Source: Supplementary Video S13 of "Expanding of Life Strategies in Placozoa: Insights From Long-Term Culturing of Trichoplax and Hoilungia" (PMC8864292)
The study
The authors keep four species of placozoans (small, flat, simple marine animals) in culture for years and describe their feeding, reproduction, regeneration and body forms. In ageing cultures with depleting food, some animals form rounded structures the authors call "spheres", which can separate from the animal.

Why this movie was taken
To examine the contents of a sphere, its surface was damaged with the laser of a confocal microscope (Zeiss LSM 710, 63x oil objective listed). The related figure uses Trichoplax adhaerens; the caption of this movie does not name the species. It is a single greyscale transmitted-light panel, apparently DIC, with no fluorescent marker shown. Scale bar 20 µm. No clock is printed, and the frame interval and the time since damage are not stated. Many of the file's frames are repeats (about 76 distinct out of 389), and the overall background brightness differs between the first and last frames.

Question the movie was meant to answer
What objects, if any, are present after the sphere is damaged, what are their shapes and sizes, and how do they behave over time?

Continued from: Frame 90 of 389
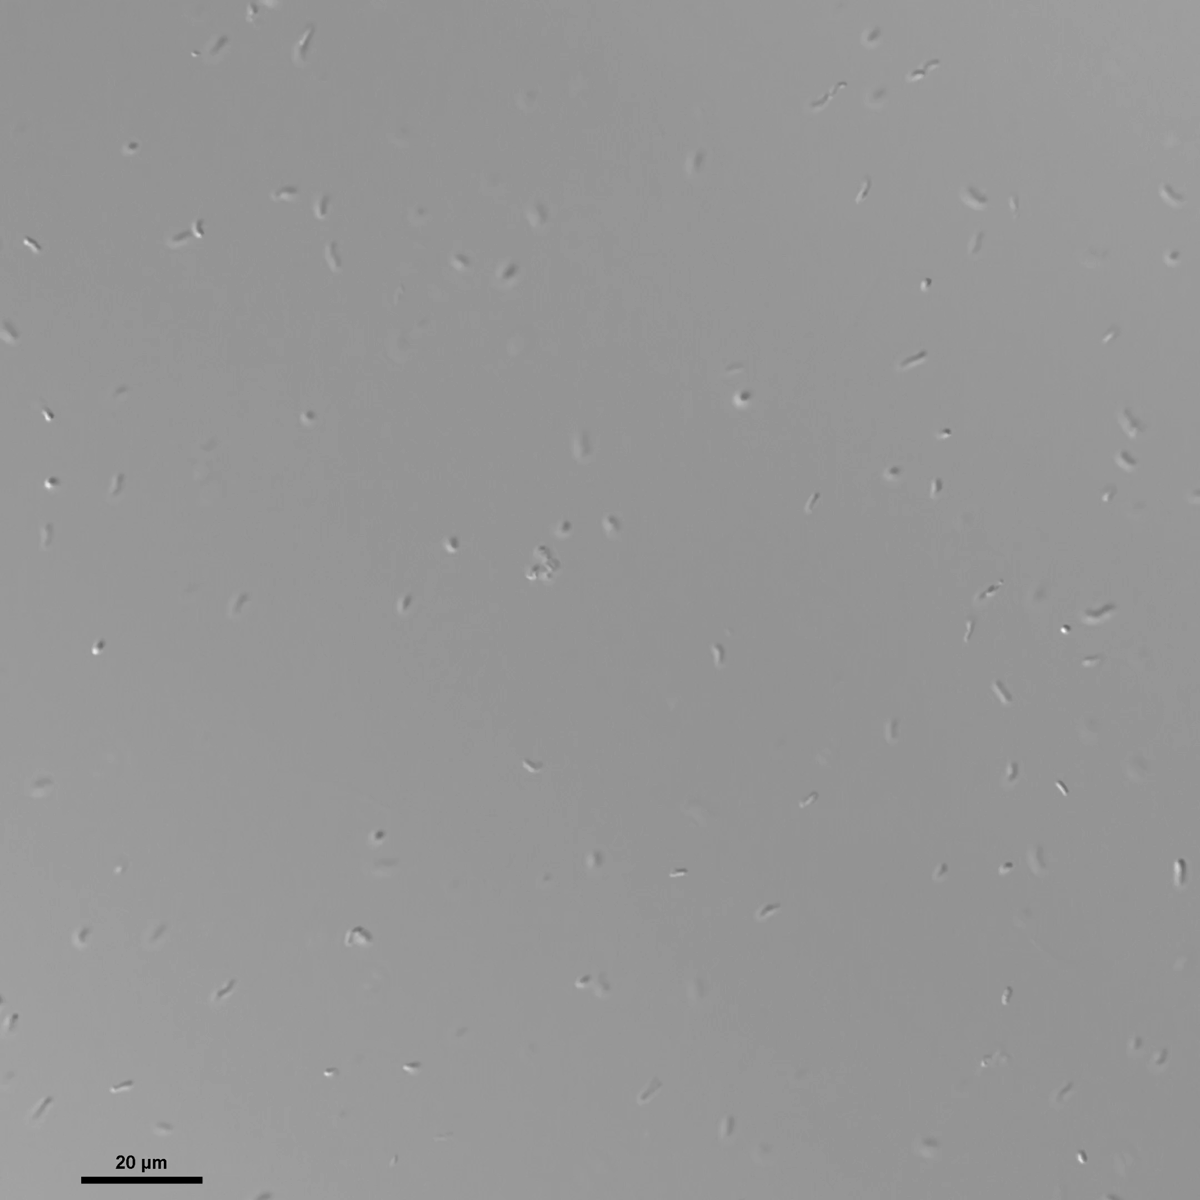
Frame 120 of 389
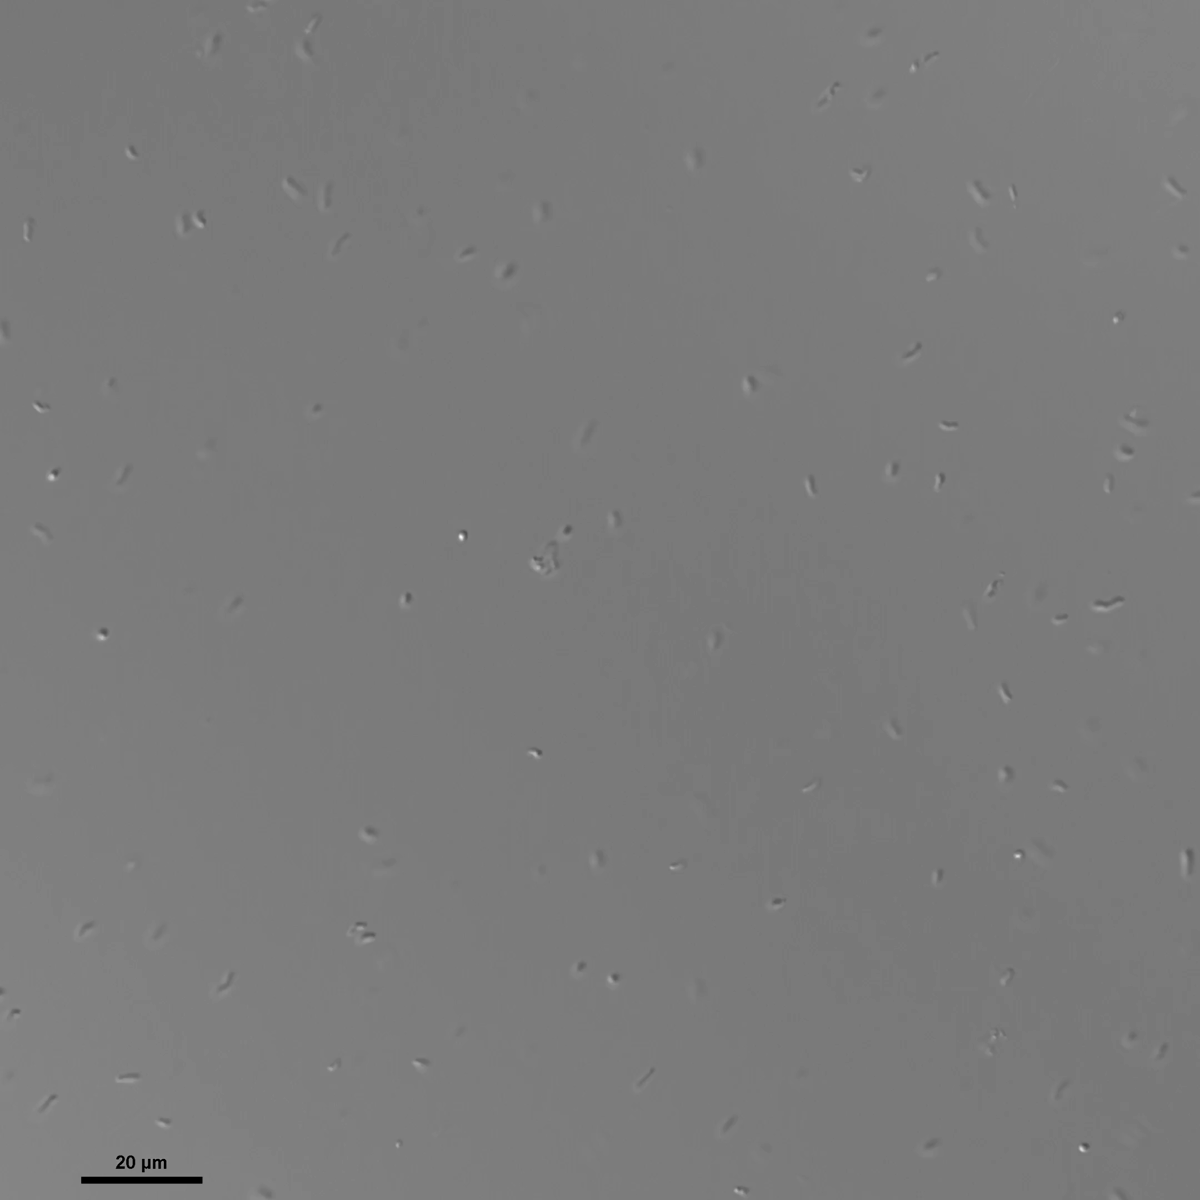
The swimming cell keeps shuttling: it runs about 8 µm back along its axis, reverses and runs about 7 µm forward, then continues about 6 µm further, passing close to a rod that does not follow. Such back-and-forth runs resemble the run-reverse swimming often recorded in marine bacteria (PMC12173485). The short rods are still a passive suspension. Most sharply focused ones advance another 1–3 µm in the same general direction as before, each turning on its own, while many blurred ones stay nearly put, so the weak flow at one depth persists.

The contacts now prove unequal. Two rods close enough to look paired move steadily apart, their centres going from about 3 to 6 µm, as unattached neighbours would under Brownian motion; without a visible constriction beforehand, this is not evidence of division. The arched pair keeps together, but one of its curved members folds into an L, as two hinged cells or one curved cell rolling would look. The small branched cluster is carried about 3 µm while folding differently, which fits flexible adhesion. The central cluster, compact until now, looks more open, either loosening or tilting.

One of the longest bodies shows a clear bend near its middle, suggesting two joined cells, perhaps an unfinished division, though end-to-end sticking would look the same.

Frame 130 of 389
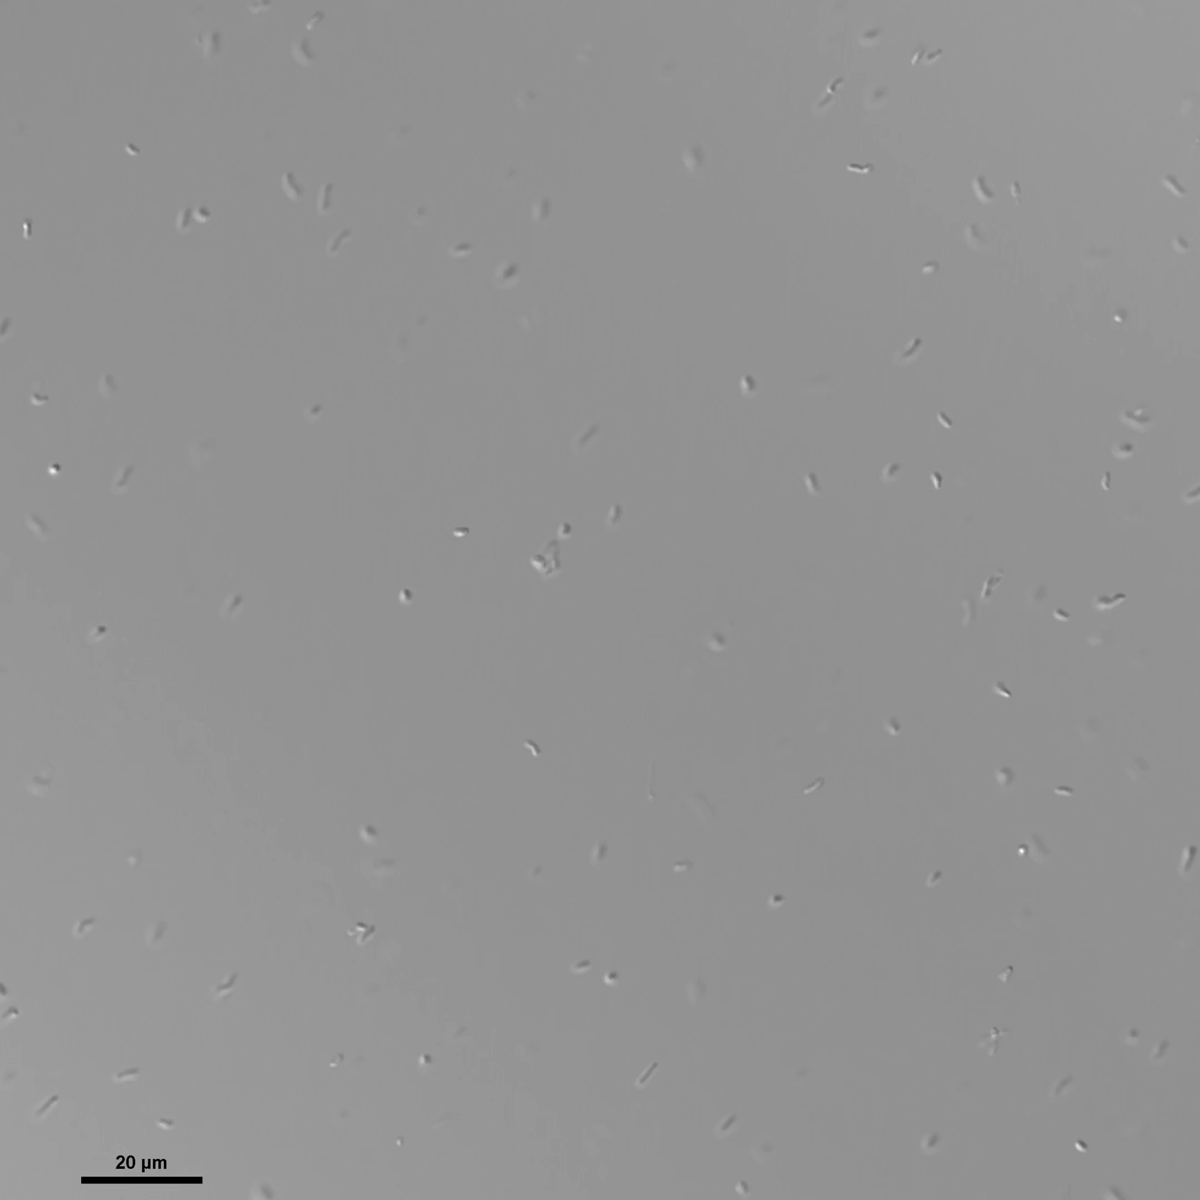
Over this single short step the short rods keep jiggling and turning passively. Most shift less than about 1 µm, and the sharp ones share about 0.4 µm in the usual direction, the same amount per image as before, so the flow has not weakened. The swimming cell again stands out: it runs about 8 µm further in the same direction as its last run, becoming blurred as it leaves the focal plane.

Among the rods, rotation is easier to see than travel. At least two dots lengthen into rods while one rod shortens to a dot, again as expected of one rod type tumbling end-on. The contacts flex too: a compact V-shaped body unfolds into a nearly straight chain 4–5 µm long, and the small branched cluster spreads into a star without losing members, both consistent with flexible adhesion. The bent long body stays in one piece, and the central cluster hardly changes, so the loosening suspected earlier gains no support.

A thin thread about 7 µm long with a denser dot at one end appears where nothing lay one image earlier. It could be another fast-moving cell, or a filamentous bacterium tilting into focus. No division is visible.

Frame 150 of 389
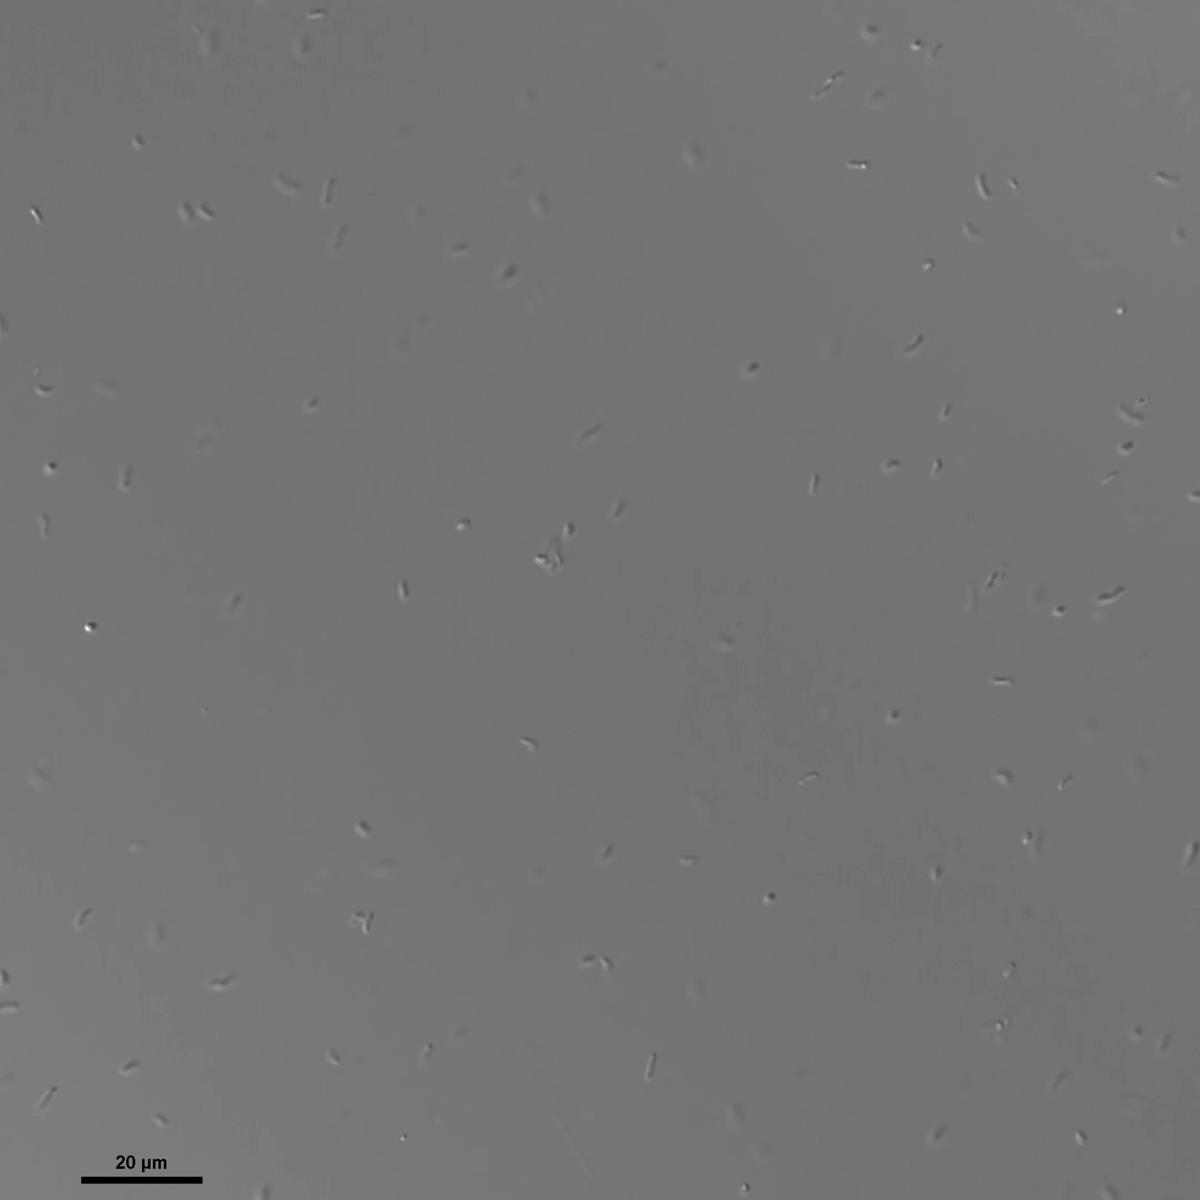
The swimming cell slows and turns. After moving only about 1–2 µm in one image it shifts about 5 µm at right angles to its earlier runs, and it now looks compact and blurred, as if tipped toward the viewer or no longer drawn out by its motion. The short rods remain suspended and passive. Many of the sharp ones moved together by about 1–1.5 µm in the usual direction while turning individually, and several blurred rods hardly moved, so the weak, depth-dependent flow persists.

Two neighbouring rods closed from about 5 to 3 µm between centres and now lie almost end to end, forming a bent pair. They are the same two that drifted apart earlier, so meeting and parting are both reversible and the pair's shape cannot be evidence of division; whether the cells have stuck remains to be seen. The three-armed clump folds into a Y, while the star-like cluster looks smaller, probably folded or tilted, since no members are seen leaving. The chain that unfolded from a V stays extended and joined.

A very faint straight thread about 12 µm long appears, longer than earlier ones, in a place that was empty one image before. It could be a filamentous bacterium or a fast cell smeared along its path. The darker background reflects illumination.

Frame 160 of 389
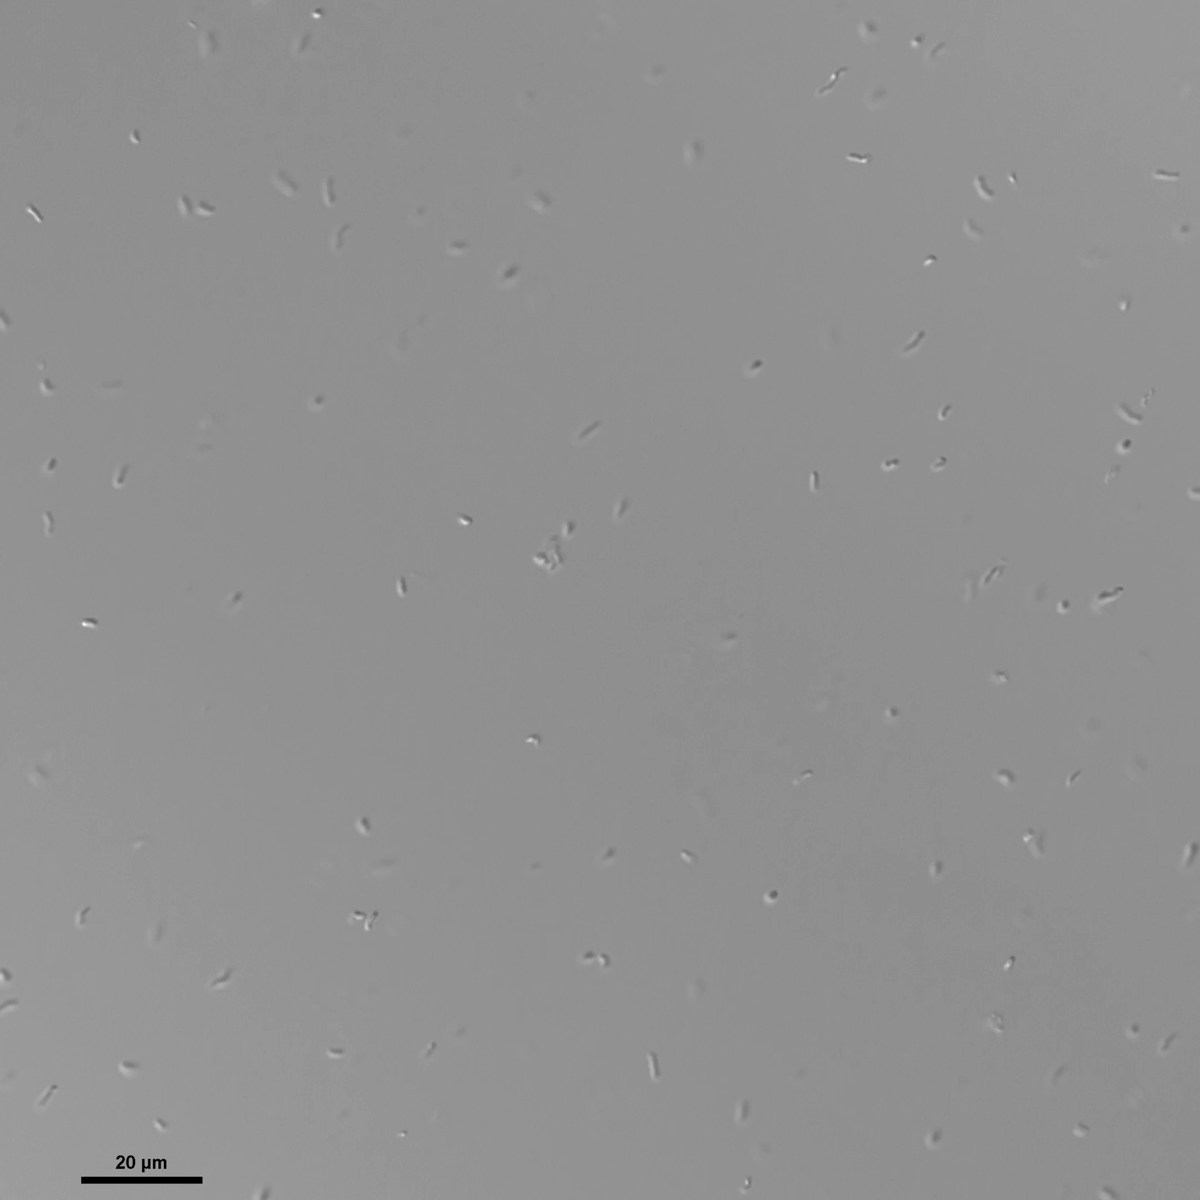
The bacteria-like rods are mostly jiggling and turning in place, as expected for passive bodies over one short step. Most shift less than about 1 µm, with a shared displacement of about 0.5 µm among the sharp ones, and the central cluster barely changes. The cell that had been swimming is now nearly at rest as well, shifting only about 2 µm, so motility here is intermittent. Rotation again dominates among the rods: at least two bright dots lengthen into short rods, while other rods shorten as they tip end-on.

The newly formed bent pair is still together, about 3 µm between centres, but one short step cannot distinguish sticking from lingering nearby. The Y-shaped clump opens its arms yet keeps them close, and the smaller star-like cluster refolds into a ring-like outline, both consistent with flexible adhesion. The extended chain also holds.

The long thread has disappeared within this one step, while rods nearby moved less than 1 µm. It may have left focus, but such prompt loss also fits a body that moves quickly. A faint curved thread about 5 µm long appears beside another rod; whether it is attached to that rod is unclear. No division is visible.

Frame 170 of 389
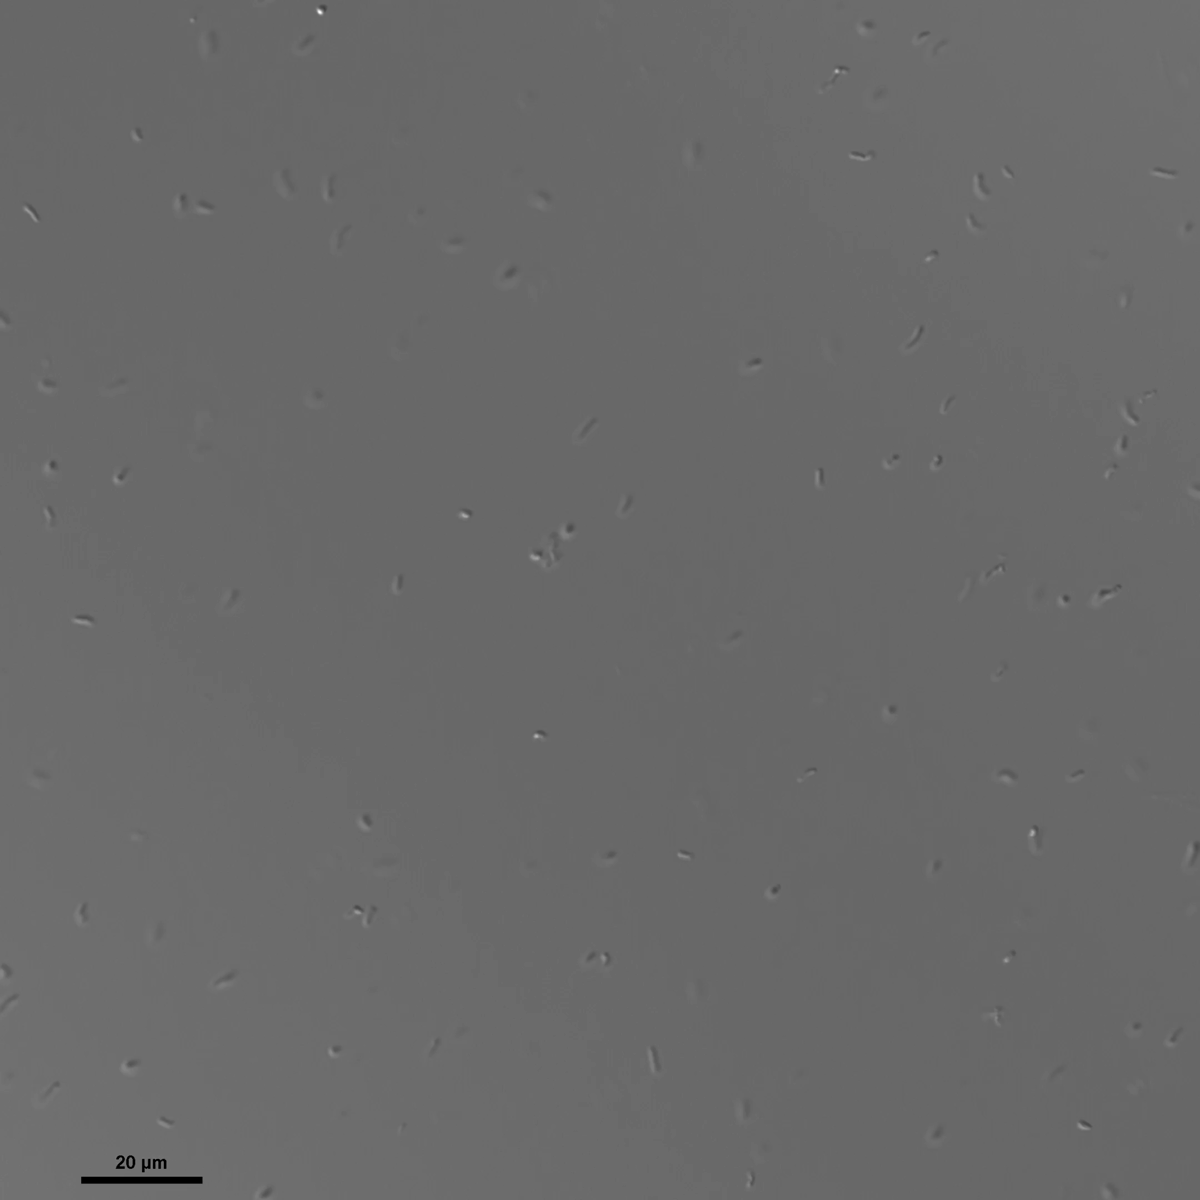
The rods keep turning and jiggling passively, with a small common displacement. Most sharp ones shift about 0.5–1 µm, many in roughly the same direction, while many blurred ones stay put, consistent with the weak layered flow described before. The cell that swam earlier still rests, moving less than about 2 µm.

Tumbling remains the clearest change: several dots lengthen into short rods, including one next to a curved rod, while another rod tips to a dot. Because bodies change in both directions, this is rotation of one rod type, not growth.

The star-like cluster opens from a ring-like outline into a three-armed shape, with no member seen leaving, which supports the earlier guess that its smaller size was folding or tilting. The Y-shaped clump also holds together. The two rods that met end to end have swung side by side into an arch and remain close, as loosely touching cells may.

The curved thread beside one rod is no longer visible although the rod stays in view, so nothing supports its being attached. It may have tilted or swum away, or the darker illumination could hide it. No division is visible.

